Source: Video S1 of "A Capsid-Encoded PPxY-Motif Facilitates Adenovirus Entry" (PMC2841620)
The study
The authors examine how adenoviruses enter human cells, concentrating on protein VI, an internal protein of the viral capsid, and on a short sequence in it (a PPxY motif). They compare normal and mutated protein VI, both in virus particles and expressed alone in cells.

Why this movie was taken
It is live imaging of normal (wild-type) adenovirus 5 protein VI made by the cell itself from a transfected plasmid; no virus infection is described. U2OS cells (human bone osteosarcoma) express protein VI fused at its N-terminus to the red fluorescent protein mRFP, filmed about 24 h after transfection. No drug treatment is described. One panel, one channel in greyscale: bright signal is mRFP-protein VI. No other structure is labelled. Nikon TE 2000 microscope, Cascade 512B camera, 1 frame per second; the printed clock runs from 0 to 298 sec. The printed scale bar reads 1 µm, but the paper does not confirm it. Whether the file was corrected for bleaching is not stated.

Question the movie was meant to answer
Where is protein VI signal in the cell, what shapes does it take, and does its position change over time?

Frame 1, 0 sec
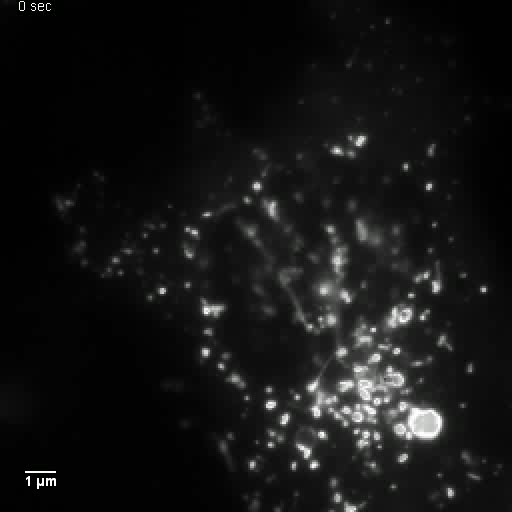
Protein VI is coating membranes in this U2OS cell rather than spreading through the cytosol: mRFP-protein VI sits in many discrete puncta over a dark background, and several larger bodies show bright rims around dimmer centres, as expected for a protein on the limiting membrane of a vesicle. In an infecting adenovirus, protein VI lies inside the capsid. Other work shows that it is released as the capsid partly disassembles and that its amphipathic helix binds and disrupts the endosomal membrane. Its PPxY motif is of a type that binds WW domains, such as those of Nedd4-family ubiquitin ligases. Here the cell makes protein VI itself, without virus, so the movie asks where the protein goes on its own and whether its carriers move.

The labelled compartments crowd on one side of the cell, beside a dark area that may be the nucleus, while smaller puncta scatter toward the periphery. Thin strands link or extend from some bodies, probably membrane tubules. The largest body has a bright rim and a filled interior, perhaps a swollen endosome or lysosome holding internalised protein, although overexpression could also produce it. Without an organelle marker their identity stays open, and one frame cannot show transport.

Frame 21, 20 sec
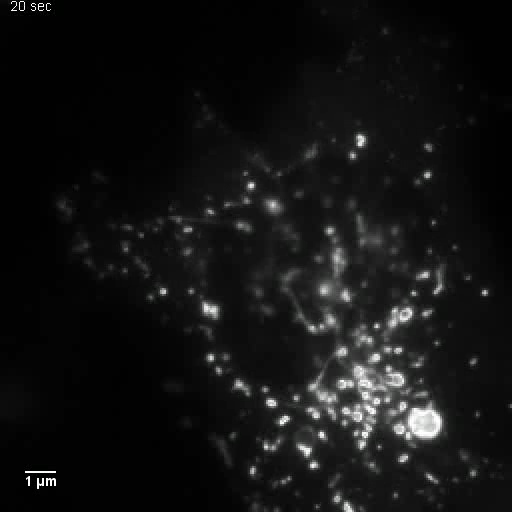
Protein VI-bearing membranes are split between mobile carriers and compartments that stay put, which indicates active transport. Toward the cell edge, small puncta rearrange within 20 seconds. Beside the crowded cluster, an elongated carrier stretches and travels along the cluster's outer flank for about 8 seconds, then turns, slides back in and stops at the cluster edge beside the largest body by about 13 seconds. A short-tailed punctum on the same flank draws out briefly into a curved tubule and then returns to a single straight tail. Along the border of the presumed nucleus, a thin, nearly straight tubule becomes distinct by about 10 seconds, reaching toward the periphery.

Runs, a sharp turn and long thin tubules suggest motors pulling membrane along microtubules, as endosomes do in other cells, though neither is labelled here. Meanwhile the rimmed vesicles, the largest body and the strand linking two bodies near the cluster largely hold their positions, perhaps because they are bulky, crowded or tethered. Whether protein VI recruits the transport machinery or simply rides on already moving endosomes cannot be told from this cell alone.

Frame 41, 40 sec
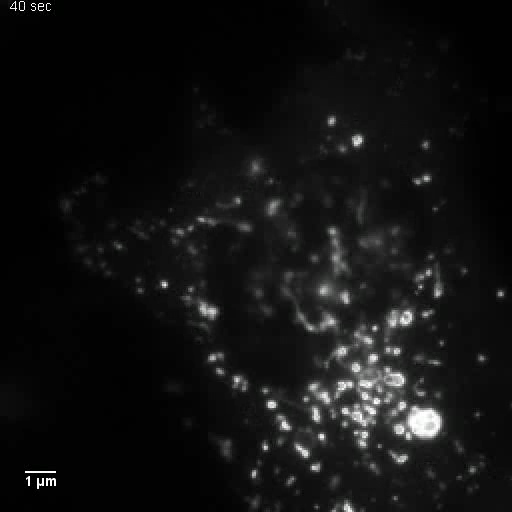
The thin membrane strand between two protein VI-positive bodies beside the cluster gives way. From about 20 seconds its end on the body deeper in the cluster pulls free and draws back; it still spans most of the gap at 23 seconds, but by 27 to 30 only a short tail remains on the body nearer the cell centre, and that tail persists to 40 seconds. A free end that retreats steadily toward one anchor, then a stable stub, fits release or scission at the far end followed by recoil; movement out of focus would not travel along the strand.

The straight tubule along the presumed nucleus also changes, bowing into an arc by about 30 seconds and then appearing shorter, as if tension on it had dropped. The curved tubule nearer the cell centre and the rimmed vesicles keep their places. The largest body stays put but condenses: by 40 seconds its radius is roughly a tenth smaller than at the start and its interior has brightened almost to the level of the rim, while the rest of the cell dims. Loss of fluid volume that concentrates the protein inside could explain this, although a focus change may contribute.

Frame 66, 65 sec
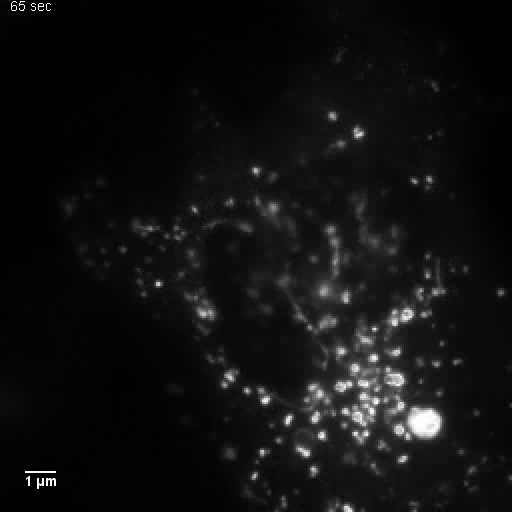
Protein VI-positive membrane at the cluster is sending out a new tubule toward the cell centre. From about 44 seconds a side branch sprouts from the tail left by the earlier strand and lengthens over some ten seconds toward the bend of the curved tubule nearer the cell centre, which itself keeps its hooked shape. By 54 to 58 seconds the branch tip is close to that bend, and a faint thin path spans the space between them at 65 seconds. Growth from the cluster outward suggests that a motor caught the tip of the branch and drew it along a microtubule, with its thinness due to tension. Whether its membrane fuses with the curved tubule or merely meets it cannot be resolved, so cargo exchange is only a possibility.

Along the presumed nucleus, the other tubule bows again, curving around the border by 57 seconds, while small puncta on the opposite border shift position. The largest body goes on narrowing and its rim is now lost against a bright interior, though the signal there is close to saturation. The rimmed vesicles stay put, so protein VI's overall distribution holds while its thin membranes keep reshaping.

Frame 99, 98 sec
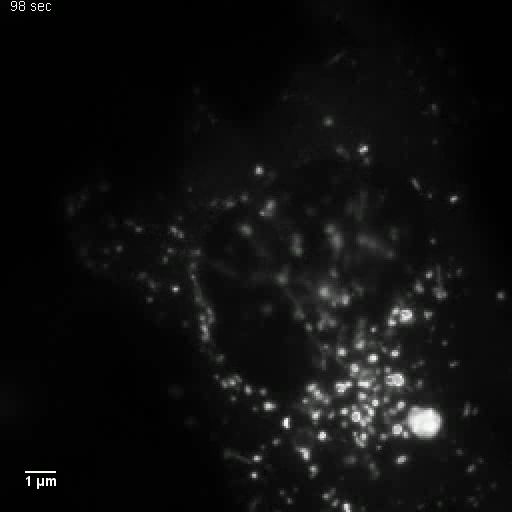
A compact protein VI carrier now runs along the thin path between the curved tubule and the cluster. It leaves the bend of the curved tubule at about 67 seconds, reaches the fork on the cluster side by 73 and stays there as a bright spot to 98. The path behind it looks dim and broken from about 76 seconds. The carrier may be a vesicle on the same microtubule, or a bulge of membrane sliding along the tubule; either way, the branch and the carrier used one route in opposite directions.

Around the presumed nucleus, one tubule is lost as another elongated structure forms. The arched tubule on the border away from the cluster fades from about 76 seconds, straightens by 82 and is gone by 87, leaving a spot near its inner end. Retraction, scission or movement out of focus could explain this. Meanwhile, a compact group of carriers on the outer flank rearranges into a beaded line hugging the border by 98 seconds. This could be one tubule under tension or separate vesicles queued along a single microtubule; the beading leaves both open.

The clustered rimmed vesicles and the largest body mostly stay put, so the mobile and stationary populations persist.

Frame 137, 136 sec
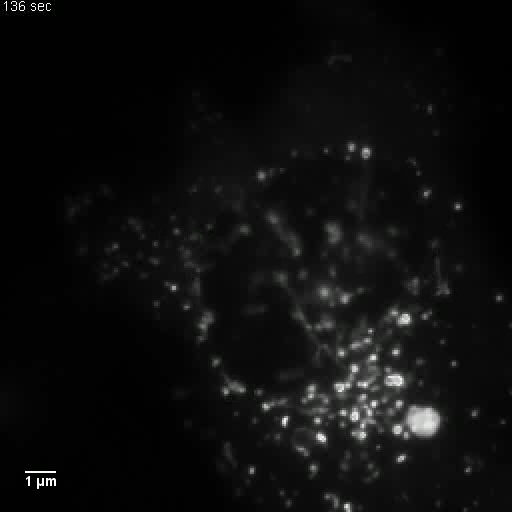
Protein VI-positive carriers keep alternating between pauses and fast moves. The beaded line along the nuclear border has largely lost its continuity by 104 seconds and ends as compact groups, which favours separate carriers briefly sharing one path, although a tubule that fragmented would look similar. Beyond the far border, a punctum jitters within a small area until about 130 seconds, then moves within two seconds to sit beside a neighbouring vesicle closer to the nucleus, probably on a quick motor-driven run.

The faint tubule toward the cluster becomes continuous again and reaches it with a forked end by 136 seconds. Near the cluster, membrane appears to pass between two neighbours. A bright body had sat on the rim of a large, weakly labelled vesicle; at about 109 to 112 seconds its larger half swings round the rim and stretches to the body on the vesicle's side. Within a few seconds that neighbour is brighter by about a third, and the piece on the rim has faded. This fits docking followed by fusion, although close overlap would look the same. The largest body and most rimmed vesicles stay put, so local exchange leaves the overall distribution unchanged.

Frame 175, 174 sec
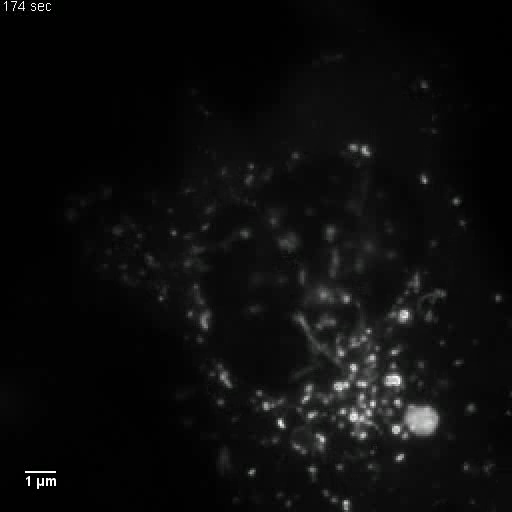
Protein VI-positive bodies make and break brief links with their neighbours. Toward the upper side of the presumed nucleus, two bodies each lie just short of a small, separate punctum at 155 seconds. By 163 to 168 thin tails join each body to its punctum, and by 174 each pair is apart again across a dark gap. Because the puncta were there first, a passing contact explains this as well as tubule scission does; a thin link below detection or out of focus could also remain.

The tubule reaching the cluster loses the half farthest from the cluster between about 149 and 155 seconds. The remaining half then looks thicker and brighter, suggesting that released membrane recoiled into it, and by 168 to 174 its other end extends straight on into the cluster. A separate rod-shaped carrier lying over the presumed nucleus slides up to the tubule's fork by about 165 and then backs away. On the opposite nuclear border, a compact group draws out a thin line at 141 to 149 seconds, which has broken up again by 155. This repeated use of one route supports an underlying track, probably a microtubule. The largest body and most rimmed vesicles remain in place.

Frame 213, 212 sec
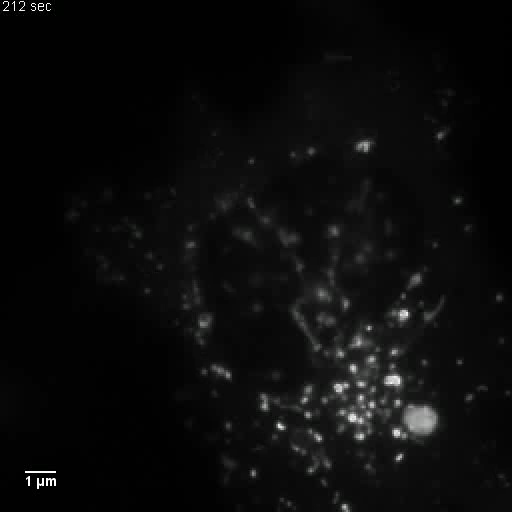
Protein VI-positive carriers reverse direction as well as run and pause. On the outer flank of the cluster, the hooked carrier branches by 187 seconds, and within about four seconds one arm shoots out as a straight, thin tubule reaching toward the periphery while its trailing end shortens. The same membrane slides back toward the cluster from about 199 seconds and is shorter and thicker at one end by 212. Opposing motors, probably kinesin and dynein, may be pulling on it in turn. Farther out, a punctum runs toward the cell edge between about 174 and 187 seconds and then slows.

Over the presumed nucleus, one of the fragments left apart at 174 draws out into a long tubule reaching the perinuclear bodies by about 195 to 206. A dark gap still separates it from the body it had joined, so the two behave as distinct carriers. The anchored tubule meanwhile loses its cluster end, the nearby rod rounds into a faint spot, and a thin strand grows between two bodies beneath the nucleus. The rimmed vesicles and largest body stay put.

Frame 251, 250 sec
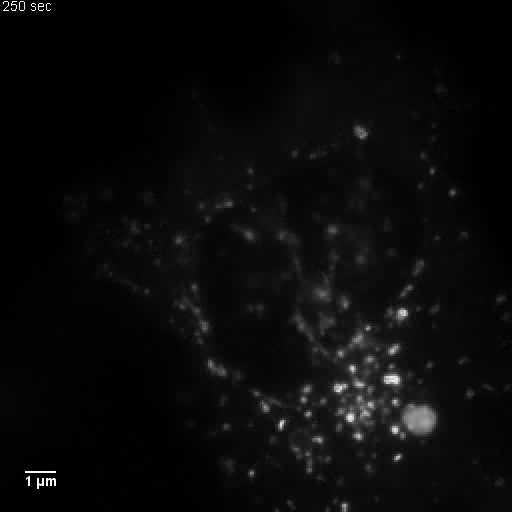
Protein VI-bearing membrane from the periphery is now being delivered toward the perinuclear cluster. The thin carrier on the cluster's outer flank continues the return noted earlier. It slides inward from about 218 seconds, shortens by 231 and ends beside a punctum at the cluster's edge, where one elongated body lies by 244 to 250. This steady, directed shortening fits dynein-driven transport followed by docking, although overlap without fusion would look the same.

Just above the cluster, a compact body keeps its shape until about 231 seconds, then reaches out a tubule that touches a small neighbouring punctum at about 233 to 236 and lets go by 237. The body is then about a third dimmer and the punctum about a third brighter, as expected if membrane passed from one to the other; by 250 they lie as two segments in line. The anchored tubule regains its cluster end by about 237 to 244 seconds, so its route is used again. The long tubule across the upper nuclear region is continuous at 237, but only its inner part remains clear by 250.

The strand beneath the nucleus persists, and the largest body and most clustered vesicles still hold their places.

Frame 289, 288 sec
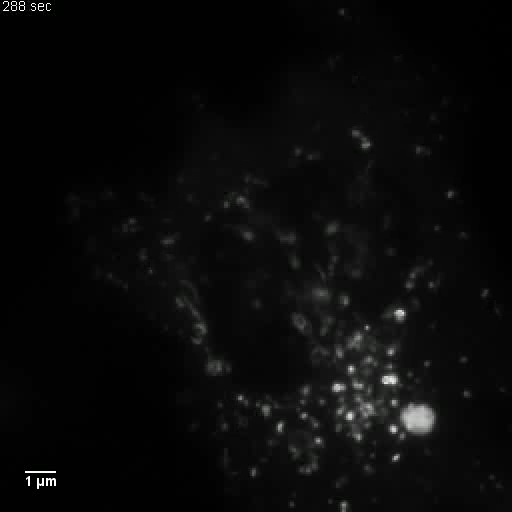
The largest body suddenly gains protein VI signal while its neighbours do not. From about 265 seconds its brightness climbs by roughly 40% to 288, at constant size, as other compartments keep dimming. A change of focus should alter its outline or nearby vesicles too, and neither happens. Delivery of labelled membrane is possible but no large carrier is seen to join it; a change inside the body that makes the fluorophore brighter would look the same.

Elsewhere tubules relax into compact membranes as tension on them drops. The anchored tubule thins by 256 seconds and loses its cluster end by 263. The membrane left behind shortens and from about 264 to 268 is an oval body with a dim centre, consistent with recoil of a tubule into a vesicle whose limiting membrane carries protein VI. A tightly folded tubule would look similar. On the opposite nuclear border, an elongated carrier likewise becomes compact after about 256 seconds, while neighbouring membranes curl into loops by 288. The strand beneath the nucleus dims between the puncta along its route. Above the cluster, the two segments meet at 256, part by 263 and form a bent tubule by 288, so these carriers make contact repeatedly.

Most clustered vesicles hold position: nearly five minutes of remodelling has not redistributed protein VI across the cell.

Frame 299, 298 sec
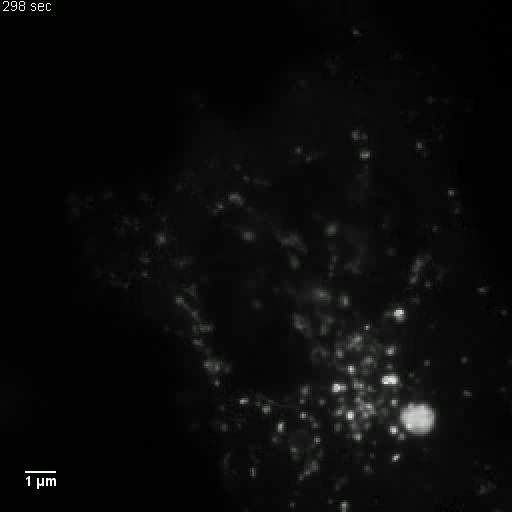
Protein VI-positive membranes are still being pulled along the nuclear border as the movie ends. On the side away from the cluster, the loops seen at 288 seconds open out and become a beaded, nearly straight row by 295 to 298, as if tension had returned, although separate carriers lining up would look similar. Beneath the nucleus, a small punctum leaves its neighbours after about 293 seconds and moves steadily toward this row, ending just below its lowest body. A faint strand still marks the route toward the cluster, so that path probably persists.

Above the cluster, the bent tubule gathers into a shorter, thicker body by 294, then draws out again into two lobes. The oval body near the nucleus keeps a dim centre to about 293 seconds and is less distinct by 298, having looked like a vesicle for some 30 seconds.

The largest body stays put; its brightening peaks at about 292 to 294 seconds and has begun to fall, so whatever raised it was brief. Most clustered vesicles stay put too. Protein VI made without virus thus labels both stationary compartments and a small, mobile tubulovesicular pool; its dependence on the PPxY motif remains untested here.

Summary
Protein VI made by the cell without virus associates with membranes. At 0 sec mRFP-protein VI outlines rimmed vesicles and fills puncta and thin tubules, leaving the cytosol dark. Two populations persist. Beside the presumed nucleus, a crowded cluster and one very large body hold their places, the body shifting by no more than about half its own radius. Around them, a mobile pool is continually reshaped. A strand between two bodies pulls free from one end by 27 sec; a branch then grows from the cluster toward a curved tubule (44 to 58), and a compact carrier runs back along that route (67 to 73). Other carriers run, pause and reverse, including one that slides back toward the cluster between 199 and 244 sec. Some touch and seem to pass membrane to a neighbour (109 to 116, 233 to 237). From 256, several tubules shorten into compact bodies, while carriers on the far nuclear border form a row again by 298.

Microtubule motors, acting against membrane tension and tethering, would explain this behaviour, but neither tracks nor motors are labelled. The signal dims overall by about half, probably mainly from bleaching, yet its broad distribution is unchanged. The largest body departs from this trend, brightening from 0 to 65 and again from 265 to 292.

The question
The movie answers the question clearly for where the signal lies and what shapes it takes. Protein VI is concentrated in a perinuclear cluster, with smaller carriers toward the periphery; it appears as puncta, rimmed vesicles, tubules and one large body (0 and 65 sec). Its position changes locally, as individual carriers move and tubules extend or retract (0 to 13, 44 to 73, 130 to 132, 174 to 187, 199 to 250), but there is no net redistribution (compare 0 with 298).

Mechanism is answered only partly, and not by this movie. In the paper's companion movie, 27% of tracked puncta in a normal protein VI cell move more than 5 pixels in 9 sec, against none in a cell treated with nocodazole, so the longer runs probably need microtubules. In the cell labelled VI-M1, the name used for the PPxY mutant (PMC5325606), about 6% do, and most of the protein sits in one large mass beside some diffuse signal, so the motif probably affects location and motion. That is one cell per condition. Organelle and motor identity remain untested. The printed scale would make this cell implausibly small for U2OS, so I give no speeds.

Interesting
1. The largest body loses its rim and fills in over the first 100 sec as its radius falls by nearly a fifth. Shrinkage alone would concentrate the signal by about the amount seen after allowing for the cell's dimming, so the body may be losing fluid and need not be gaining protein. Its later rise of about half, at constant size and with neighbours unchanged, needs another cause, such as delivery of labelled membrane or a change inside the body. Confidence is moderate that both changes are real, since early saturation and focus may contribute to the first, and low for their causes. Test with z-stacks, a volume marker, a pH sensor, lysosomal markers and electron microscopy.

2. Membranes reuse the same paths, notably the one between the curved tubule and the cluster, along which a branch grew one way (44 to 58) and a carrier ran the other (67 to 73). They probably follow stable microtubules. Confidence is moderate, since a continuous tubule could itself be the path. Test with labelled tubulin and with nocodazole applied during filming.

3. Clustered compartments stay put while nearby carriers move, suggesting tethering, crowding or a mature, less mobile class of organelle. The immobility is clear; its cause is unknown, and overexpression may contribute. Test with Rab5, Rab7, Golgi and centrosome markers, dynein inhibition, and cells expressing less protein VI.

